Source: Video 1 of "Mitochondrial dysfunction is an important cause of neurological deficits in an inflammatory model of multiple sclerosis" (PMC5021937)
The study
The authors induce experimental autoimmune encephalomyelitis (EAE) in adult female mice by immunising with MOG 35-55 peptide, expose the spinal cord under isoflurane anaesthesia, and use in vivo confocal microscopy to examine mitochondria, axons and inflammatory cells at different disease stages. The mice carry a transgene for CFP in neuronal mitochondria; CFP is not mentioned for this movie.

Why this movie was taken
It is part of the description of immune cells in the inflamed cord. It is a time-lapse in the dorsal column of cells the authors identify as macrophages, mainly by shape. Red is TMRM, a dye that accumulates in polarised mitochondria. Green is DAF-FM diacetate, which becomes fluorescent on binding nitric oxide. Both dyes were applied to the exposed cord. Single panel; the printed clock runs from 0 to 26 sec over 27 frames, so about 1 s per frame. No scale is given. The caption does not state the disease stage; the text cites the movie when discussing the onset of neurological deficits.

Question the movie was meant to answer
Is there a nitric oxide signal in these cells in the living spinal cord, and if so in which of them?

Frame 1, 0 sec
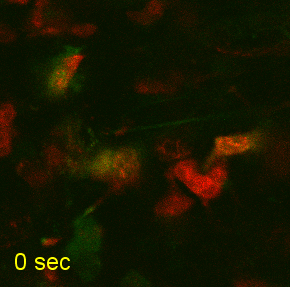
Macrophages have gathered in the dorsal column, a tract of ascending sensory axons, in a mouse whose immune system was primed against myelin. In EAE generally, such cells are infiltrating monocytes and activated microglia, and they can switch on inducible nitric oxide synthase, which makes nitric oxide from arginine. The gas diffuses across membranes and can block cytochrome oxidase, so it could starve nearby axons of energy, or the producing cell itself. The experiment asks which living cells carry a nitric oxide signal. DAF-FM reacts irreversibly, so its brightness reflects accumulated exposure and dye loading rather than release at this instant.

The population is already mixed. The large lobed cell and its neighbour across a narrow dark cleft retain strong TMRM with almost no DAF-FM, so they hold polarised mitochondria without detectable nitric oxide. The blocky cell beside the lobed one, and several others, carry both signals, so a nitric oxide signal does not require lost mitochondrial potential. One large, pale cell has DAF-FM with little TMRM, perhaps because its mitochondria are depolarised, though poor TMRM loading or focal depth could also explain it. The faint DAF-FM streak between cells is probably an axon or cell process.

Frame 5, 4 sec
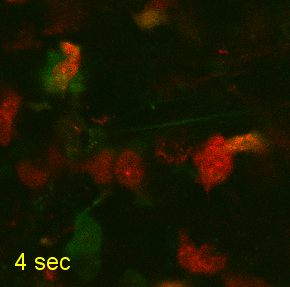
The macrophages that keep strong TMRM but little DAF-FM are the most mobile. The lobed cell's neighbour leaves the cleft, stretches out and moves more than a cell length away, while the lobed cell withdraws its side lobe and rounds up against the blocky cell, keeping a pointed tail. The pale DAF-FM cell and the DAF-FM streak hold their place, so this is crawling, not tissue drift. Actin protrusion and rear contraction probably drive it. Even T cells in the inflamed cord average only about 4-5 micrometres per minute (PMC6813462), so the printed seconds may be playback time.

The central pair seems to lose its DAF-FM signal at 4 sec while keeping TMRM. The loss is confined to one horizontal strip of the image, so it more likely reflects a brief jolt of the cord, probably breathing, during the DAF-FM scan than nitric oxide production stopping. In the upper cluster, TMRM and DAF-FM occupy partly separate regions, so some cells I called double-positive may be two overlapping cells.

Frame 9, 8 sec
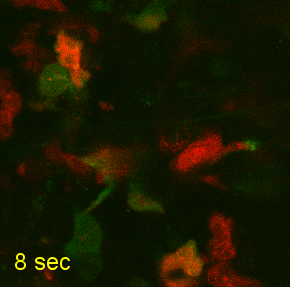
The upper cluster separates into two macrophages. The cell with intense TMRM slides off its partner and exposes a rounded DAF-FM cell with only a thin line of TMRM-bright spots. The two carry similar DAF-FM, so the intense cell has its own nitric oxide signal and is not merely lying over a labelled partner; equal DAF-FM evidently goes with very different TMRM. The rounded cell barely moves, like the pale one, which fits an activated, settled state, though two cells prove little.

Motility is not confined to DAF-FM-poor cells, as I had implied: a macrophage carrying both signals, wrapped around a dark space, pushes in from below. Beside it, a TMRM-rich cell extends two arms, then withdraws one and pours into the other, as if competing actin-driven pseudopods had resolved into one front.

The lobed cell elongates, and the "blocky cell" thins into a stalk continuous with it, tipped with DAF-FM. It may be this cell's trailing process or a closely attached neighbour. DAF-FM reappears in the central pair, so nitric oxide signalling there had not switched off, and a DAF-FM-carrying tip emerges just below it.

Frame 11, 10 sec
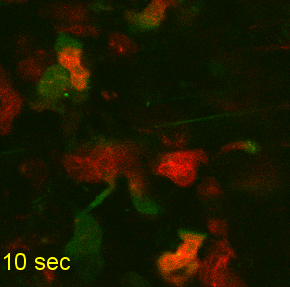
The double-positive macrophage around the dark space climbs toward the central group behind a blunt spreading front, carrying TMRM and DAF-FM together through most of its body. Only a thin rim at the front has DAF-FM with little TMRM. That fits an actin-rich lamellipodium, which usually excludes organelles but admits a cytosolic dye, although an offset between separate scans of the two dyes could also produce so thin a rim.

In the upper cluster, the intense cell also appears to gain a DAF-FM cap free of TMRM, but neighbouring cells lose TMRM across the same strip, so a jolt of the cord explains the cap better than mitochondria leaving that end. DAF-FM itself still fills the whole cell. A DAF-FM-only region therefore does not by itself mean depolarised mitochondria.

The lobed cell shortens and draws away from the stalk, which stays put with its TMRM and DAF-FM tip, favouring an attached neighbour, though a tether could lie out of focus. The pale cell and the straight DAF-FM streak still hold their place, so these movements belong to the cells.

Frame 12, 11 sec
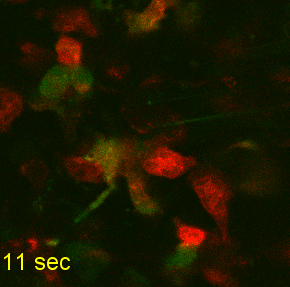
A TMRM-rich macrophage with little DAF-FM appears well ahead of its earlier position, facing the lobed cell, with its tapered tail pointing back, which suggests crawling with some shift into focus.

The cell that surrounded the dark space and the intense upper cell each look split, with TMRM at one end and DAF-FM at the other. Neighbouring cells lose the same dye across the same strips, so the split more likely comes from the cord jolting at different moments of the two scans than from the cells sorting mitochondria and cytosol. Neither cell's front or rear, nor its site of nitric oxide exposure, can be read here. The pale cell's fading and broken outline have the same cause, so it gives no sign of moving or losing its signal.

In the central pair, a double-labelled body reappears, with a small dark hole, perhaps a vacuole, at its margin. It is continuous with the thin DAF-FM process, which now extends past the edge of the faded pale cell. That favours the central cell, rather than the pale one, as the owner of the process.

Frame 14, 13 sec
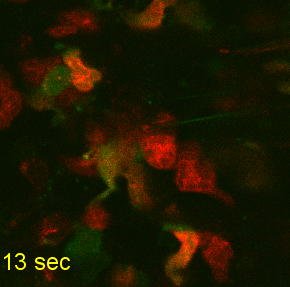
Two macrophages now carry TMRM and DAF-FM within one continuous outline, good evidence that nitric oxide signal and polarised mitochondria coexist in single cells. The intense upper cell stretches into an hourglass beside the rounded DAF-FM cell, probably squeezing past it; by 13 sec both signals fill its two ends.

The lower cell sends an arm with a DAF-FM tip toward the central group, then pulls the tip back and bends into a long crescent that holds both signals almost from end to end. The TMRM-only ends that both cells show at 12 sec coincide with strips where DAF-FM is lost, so they do not mark mitochondria-filled fronts.

The lobed cell and its tailed neighbour draw together, still TMRM-rich and DAF-FM-poor despite vigorous reshaping, so motility and DAF-FM signal vary independently. Other TMRM-rich, DAF-FM-poor cells begin to fill the space between the upper cluster and the central pair, so the population in view is growing mainly with cells that lack a nitric oxide signal. The pale cell's DAF-FM returns at its former place, while the thin process above it fades.

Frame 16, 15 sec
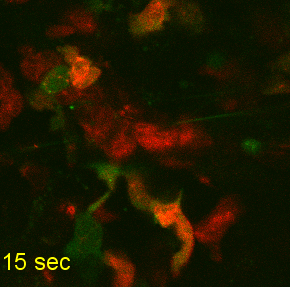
The lower double-labelled macrophage drives toward the central group again. Its arm thickens, then a bulge carrying both signals, with a thin spike, advances until it meets the double-labelled stalk below the central cell, while the rest of the body trails behind as a long tail. This fits actin leading and contraction drawing the body in. Contact may allow signalling, but the two cells could merely overlap in depth.

The lobed cell's neighbour swings alongside it as its tail tip is drawn inward, probably by rear contraction. Both remain DAF-FM-poor, as do the TMRM-rich cells now crowding the space above the central cell.

The round TMRM-rich cell is no longer seen in the gap above the pale cell, and the thin process again spans from the central cell to the pale cell. A compact DAF-FM body reappears where the earlier stalk had its DAF-FM tip. It comes and goes at one fixed site when the cord shifts, so it is probably a stationary cell or process at another depth, not a sudden source of nitric oxide.

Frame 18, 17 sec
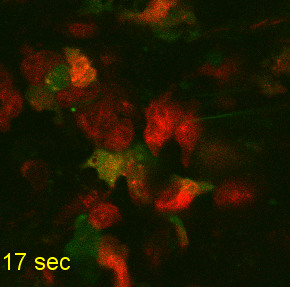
The lower double-labelled macrophage turns away from the stalk it had met and drives a new front toward its TMRM-rich neighbour. Its thin spike thickens into an arm with a DAF-FM-rich, TMRM-poor tip, then swings sideways, again fitting an actin-led protrusion that mitochondria enter late. A gap opens at the stalk, so any contact was brief. The TMRM-only crescent behind the arm and the apparent break from the trailing process at 17 sec both fall where a strip of one signal is lost, so they show neither sorting of mitochondria nor a shed tail.

The central double-labelled cell shows both signals around the small dark hole it has had since 11 sec. So lasting a hole fits a vacuole better than an engulfing cup caught closing. Its thin link to the pale cell drops out in the same disturbed strip, and a round TMRM-rich cell sits there.

The lobed cell and its neighbour round up, then point into the dark space, still DAF-FM-poor. The compact DAF-FM body is again out of view.

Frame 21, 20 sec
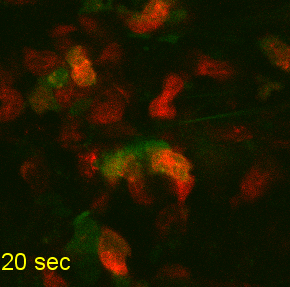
The lower double-labelled macrophage gives up its arm toward the TMRM-rich neighbour and moves back to the central group. Its DAF-FM body broadens, then arches over the dark space, and by 19 sec a continuous DAF-FM-rich arc joins it to the central cell, remaining at 20 sec. TMRM is weak in the arc, so it may be a thin protrusion from either cell, an intercellular contact or overlap.

Throughout, TMRM seems squeezed into a band, then into both ends, then into a DAF-FM-free rear. These patterns follow strips lost from one or other scan while the other signal stays continuous, so they do not show contents being pushed around the cell. At 19 sec TMRM runs unbroken into the trailing tail, which was therefore not shed.

The central cell's dark hole closes or leaves focus. Its thin link to the pale cell reappears, then drops out again.

The lobed cell stretches upward, away from the dark space. At 20 sec its lower half and its neighbour vanish together in a disturbed strip, which is not evidence of retraction. Both stayed DAF-FM-poor while visible.

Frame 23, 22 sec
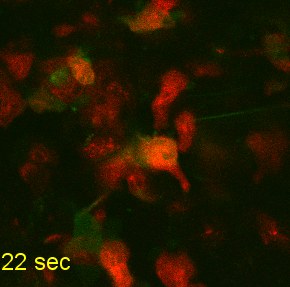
The lower double-labelled macrophage settles against the central group and draws its body into a compact mass with a thin tail behind, probably by rear contraction. It keeps both signals, so a macrophage with a strong nitric oxide signal has travelled roughly three of its own widths since 8 sec without visibly losing TMRM. The bridge to the central cell now contains TMRM as well as DAF-FM, but the two outlines have merged and its owner cannot be told.

The tail and the stalk across the dark space show only DAF-FM at 21 sec and only TMRM at 22 sec, and DAF-FM vanishes from most of the central cell at the same moment. Each dye drops out along a strip, so these switches reflect movement of the cord, not exchange of cytosol and mitochondria. The TMRM-only upper edge of the compact cell at 21 sec has the same explanation.

The lobed cell and its neighbour are visible again in their former places. Both remain TMRM-rich and DAF-FM-poor, so close proximity to a DAF-FM-positive cell has not visibly labelled them.

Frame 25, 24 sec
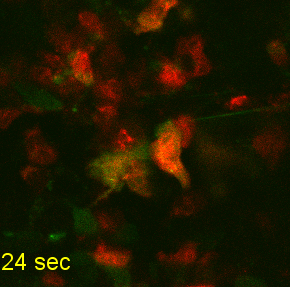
The lower double-labelled macrophage stops advancing on the central group and turns its front toward its TMRM-rich neighbour. A DAF-FM-edged point pushes out first, then the double-labelled body fills it until the two cells touch or overlap, again fitting actin-led protrusion with the body following. The neighbour holds its shape and stays DAF-FM-poor, while the lower end of the TMRM-rich cell that had reached down withdraws, probably by contraction.

The central cell shows DAF-FM across its body again while keeping TMRM, and the double-labelled cell's tail regains DAF-FM in the same frame. Both return to their earlier level after the strip lost at 22 sec, so there is no burst of nitric oxide. A DAF-FM-rich arm still joins the central cell to the double-labelled one as that cell turns away, so part of the bridge probably belongs to the central cell.

The thin process joins the central cell, favouring it as the owner. The pale cell is largely hidden at 24 sec by a disturbed strip, and a TMRM outline at its site at 23 sec is gone, probably a cell at another depth.

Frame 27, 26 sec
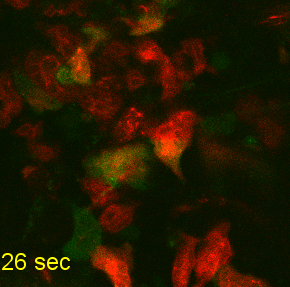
The double-labelled macrophage and its TMRM-rich neighbour remain pressed together, and the neighbour stays DAF-FM-poor despite the apposition. At 25 sec the double-labelled cell carries DAF-FM over its full length. At 26 sec its upper half shows TMRM alone, but the DAF-FM ends in a flat edge and the axon-like streak vanishes in the same strip. A jolt during the DAF-FM scan explains this better than the neighbour spreading over the cell or nitric oxide signal being lost.

The central cell keeps both signals in a compact body that still touches the double-labelled cell, and its thin process reaches toward the pale cell. The pale cell is back at its former place, DAF-FM-rich and TMRM-poor.

TMRM-rich, DAF-FM-poor macrophages push in from below, and TMRM-positive cells now cover about twice the area they did at the start. That is consistent with crawling, with some slow depth shift. Several show TMRM around a dark centre, probably mitochondria surrounding the nucleus.

The movie thus supports a nitric oxide signal in a subset of macrophages, often alongside polarised mitochondria, but cannot separate production from uptake or unequal dye loading.

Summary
In EAE, myelin-primed immunity draws monocyte-derived macrophages into the cord and activates microglia. Some of these cells can induce nitric oxide synthase, whose product inhibits respiration in inflammatory macrophages (PMC6616861). Here, cells identified as macrophages form a mixed, mostly mobile population in the dorsal column. At 0 sec some retain TMRM, so their mitochondria are polarised, with little DAF-FM. Others carry both signals, and the pale cell is DAF-FM-rich and TMRM-poor.

The lower double-labelled cell enters by 8 sec, stretches toward the central group by 15 sec, turns aside around 17 sec, moves back by 20 sec and compacts against the group by 22 sec, having travelled about three of its own widths. It then turns to a TMRM-rich neighbour and stays beside it to 26 sec. Meanwhile the area covered by TMRM-positive cells roughly doubles, mostly with DAF-FM-poor cells. That could be crawling, slow depth shift or both, because the in-focus stretch of the fixed DAF-FM streak also slides along it. The pale cell holds its place. Cells cover these distances too fast for real seconds, since T cells in EAE cord average about 4-5 micrometres per minute (PMC6813462); the clock is probably playback time.

Brief jolts of the cord, probably breathing, blank strips of one dye at a time. Abrupt splits between TMRM and DAF-FM inside a cell are mostly this, not biology.

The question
Largely yes for signal, no for source. A DAF-FM signal is present in a subset of macrophages in the living cord. The clearest carriers are the lower double-labelled cell (10, 15 and 24 sec), the upper cell and its rounded DAF-FM partner (8 and 15 sec), the central cell (11, 20 and 26 sec) and the pale cell. The lobed cell and its neighbour keep DAF-FM at background while TMRM-rich, and the pale cell keeps TMRM near background, so the signals do not leak into each other. Polarised mitochondria and DAF-FM therefore coexist in some single cells. The movie cannot show which cells make nitric oxide, because the gas diffuses, DAF-FM accumulates its product and loading may differ. The dye also reacts with dehydroascorbic acid (PMC8148321), and there is no inhibitor or unimmunised control.

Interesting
1. At 8 sec the upper cell and its rounded partner carry equal DAF-FM but very different TMRM. Nitric oxide exposure alone may not set mitochondrial potential; duration, glycolytic reserve or TMRM loading may differ. Persistent nitric oxide can lower potential (PMC3395247), and the pale cell could be further along that path or dying. The contrast is clear, its cause is not. A potential-independent mitochondrial label, a death marker and iNOS blockade would test it.

2. TMRM-rich cells stay DAF-FM-poor beside DAF-FM-positive ones, notably at 24 and 26 sec. Nitric oxide may be scavenged or too dilute to label neighbours, or these cells may load DAF-FM poorly. A nitric oxide donor would test loading; a cell-specific iNOS deletion would test source.

3. The lower cell crawls far while strongly DAF-FM-positive and still TMRM-rich, so this signal does not immobilise a macrophage. A thin DAF-FM rim with little TMRM leads its fronts at 10 and 24 sec, perhaps a lamellipodium that excludes mitochondria. Confidence in the rim is low, because the two dyes may not be scanned at the same instant. Simultaneous volumetric imaging with an actin reporter, with and without myosin inhibition, would test it.

